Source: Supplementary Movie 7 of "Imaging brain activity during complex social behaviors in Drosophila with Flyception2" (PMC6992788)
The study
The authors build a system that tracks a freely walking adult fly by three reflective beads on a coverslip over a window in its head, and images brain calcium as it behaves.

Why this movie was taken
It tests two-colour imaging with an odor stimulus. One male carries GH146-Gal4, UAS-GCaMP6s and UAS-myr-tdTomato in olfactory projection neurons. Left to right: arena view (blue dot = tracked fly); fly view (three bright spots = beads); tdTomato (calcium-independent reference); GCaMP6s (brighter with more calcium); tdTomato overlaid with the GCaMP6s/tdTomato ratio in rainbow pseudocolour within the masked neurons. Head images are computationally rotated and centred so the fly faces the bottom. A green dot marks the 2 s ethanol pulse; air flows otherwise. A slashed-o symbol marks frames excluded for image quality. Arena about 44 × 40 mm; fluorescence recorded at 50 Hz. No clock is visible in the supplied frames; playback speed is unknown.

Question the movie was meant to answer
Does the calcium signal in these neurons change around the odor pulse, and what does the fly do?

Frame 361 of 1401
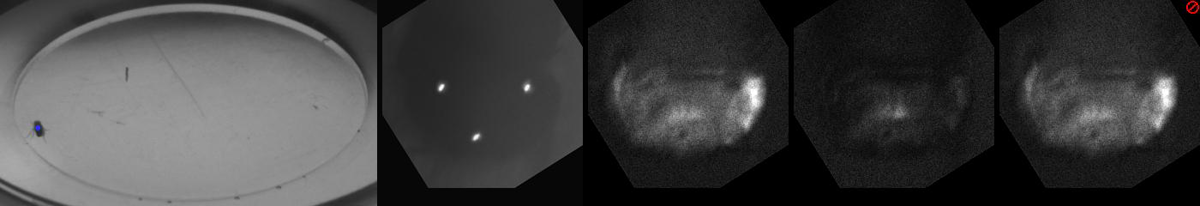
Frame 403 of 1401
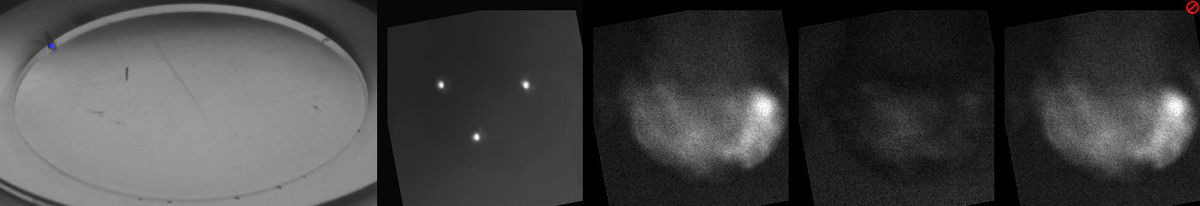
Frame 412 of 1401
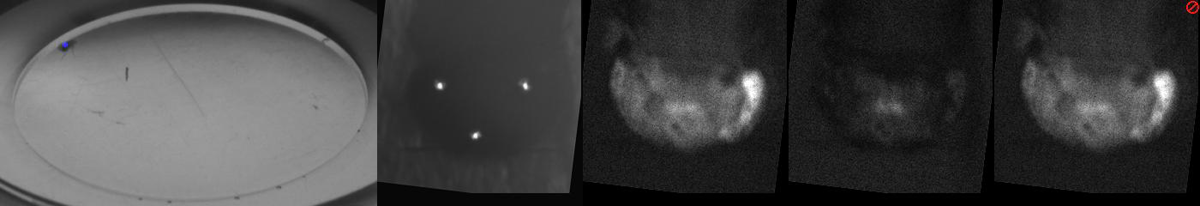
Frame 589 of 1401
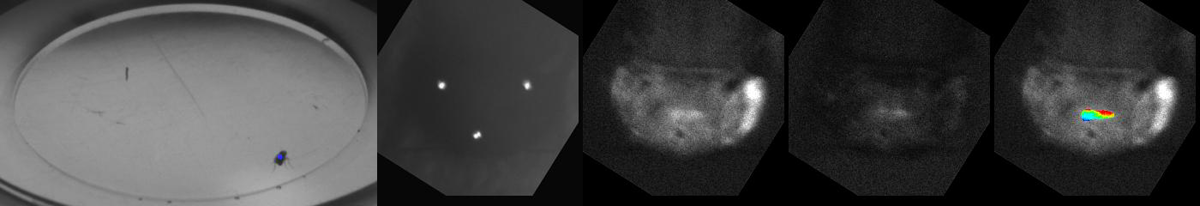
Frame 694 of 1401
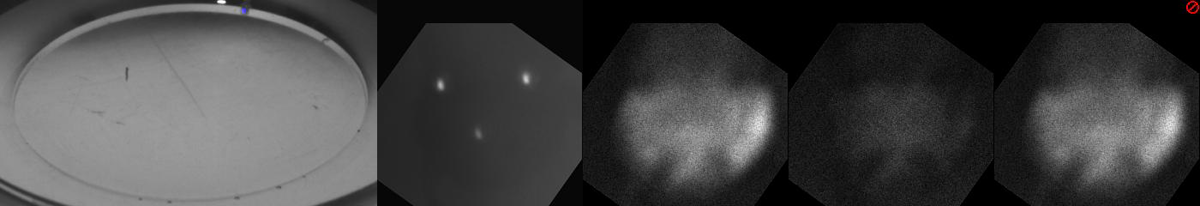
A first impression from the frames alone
The two lobes share the rise but separate during recovery. Frames: at 280 both lobes carry high ratio. At 520 the near lobe is almost wholly high and the far lobe low to intermediate; the same side is higher at 589, 600, 759 to 839, 999 and 1119, across many headings. A milder bias in the same direction exists at rest before odor (160 to 200), so there is a fixed part plus an odor-dependent part. Established: most fly receptor neurons project to both lobes, so strong one-sided persistence is not expected, although input to one antenna can drive the same-side neurons harder. Inference: unilateral slow recovery, damage or window quality on one side, different glomeruli in view through head roll, or unequal optical background.

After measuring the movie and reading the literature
One smell lobe stays active seconds longer
In one walking fly given one two-second puff of ethanol, the calcium signal in its two smell-processing lobes rose together, but one lobe had half recovered about two seconds after its peak and the other only after six to seven seconds; why is not known.

This is one fly and one ethanol pulse. The tests that would settle the cause (more flies, repeated pulses, GFP in the same neurons, identified glomeruli, one antenna blocked) cannot be run from this movie, and the source figure for the experiment, Supplementary Fig. 9, was not available.

The fly carries a calcium sensor and a red reference in olfactory projection neurons. Two bright lobes beside the midline, probably the antennal lobes (inference), respond to the pulse. The first reader saw them rise together and then part, from the colour overlay. I remeasured them from the grey channels, because the overlay is unsafe: green and red are offset by about one pixel and the mask takes more pixels from one lobe.

With channels registered, regions fixed and local background removed, the observation holds. Late in the pulse both lobes are up and their ratio is as before odor (1.11). Then the far lobe falls, half recovered 1.9 s after its peak, while the crescent-side lobe climbs to +0.93 and takes 6.6 s. In recovery the crescent-side lobe is higher in 84 of 84 frames, and 66 of 84 exceed every pre-odor frame; during the shared rise 0 of 9 do.

Two measurements speak against a simple reading. First, the balance does not fully return: of a 0.32 log-unit separation, only 0.14 (95% CI 0.06-0.22) is shown to be transient, and the crescent side was already slightly higher in 45 of 56 pre-odor frames. Second, a P1 movie without odor drifts by a similar amount. That drift, however, is shared by neighbouring tissue and follows arena position. Here the flanks do not follow the lobes, and the effect survives correction for arena position and heading. I put about 80% on the transient part being odor-linked calcium.

The cause is inferred only. A tilted window may show a slow-recovering group of glomeruli on one side; after-odor patterns in these cells do differ from odor patterns. Or one antenna or lobe truly differs; left-right differences within a fly are known. I give these equal weight. A plume reaching one antenna is less likely, since the side is the same in all eight heading-proxy bins.

The source text reports only that activity rises with ethanol, and plots hemispheres for P1 neurons. The nearest paper opened, PMC11896609, compares response size between lobes. What is left as new is a difference in recovery time in one walking fly: a new case of a known kind.

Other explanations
1. Position-dependent illumination, roll or focus, about 13%. For: the no-odor P1 movie drifts by about 0.30 log units with arena position, as large as the effect here, and baseline does not fully return. Against: there the flanks drift together with the cells; here they do not. Arena position and heading regressed out leaves +0.32. Pose terms explain 14% of baseline variance.

2. Red-green misregistration, about 2%. Real: median 1.1 px, direction changing as the fly turns. Its effect on lobe R/L is SD 0.019 log units, and it was corrected.

3. Residual plume or one antenna facing the odor, about 5%. Against: same side higher in 8/8 heading-proxy bins. The odor field was not measured.

4. Overlay mask and colour. About twice as many L as R mask pixels before odor, and a sharp cut near x=119 that may be the ROI edge. Explains the exaggerated late overlay, not the fixed-ROI result.

5. Sensor saturation or unequal expression: not excluded. No clipped display pixels in the one frame checked.

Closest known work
Nearest, opened: PMC11896609 (passages). Same: PN calcium compared between left and right lobes of the same flies, with PNs more variable between lobes than ORNs. Differs: maximum dF/F by glomerulus; the passages read describe no one-sided persistence. Left as new: a difference in recovery time after a matched rise, in a freely walking fly (n=1).

PMC5960692 (opened): prolonged post-odor calcium in ORNs and PNs with a different pattern from the odor response. No left-right comparison in the passages read.

PMC6629933 (opened): cites Gaudry 2013, ipsilateral PNs 30-50% more strongly activated by asymmetric odor. Strength, not recovery.

PMC5440167 (opened): left-right PN number and synapse differences in DM6, with modelled unitary strength equal.

PMC6992788 (source, opened): one-sided P1 activity in courtship; not PNs.

Not opened, abstracts only: PMC12889419, PMC4466247.

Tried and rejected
Misregistration as the cause (real, corrected, too small). Heading and arena position (effect remains). Tissue-wide illumination drift (explains the P1 movie, not this one). Exponential decay fits (one fit ran to a bound; discarded). Axon-tract rows as an independent readout: R rises more than L at 400-520 but weakly, within lobe scatter, and L exceeds R in the shared rise; not relied on. Overlay separation after frame 900 as strong evidence (exaggerated). A return to the pre-odor balance was looked for and not found in full.

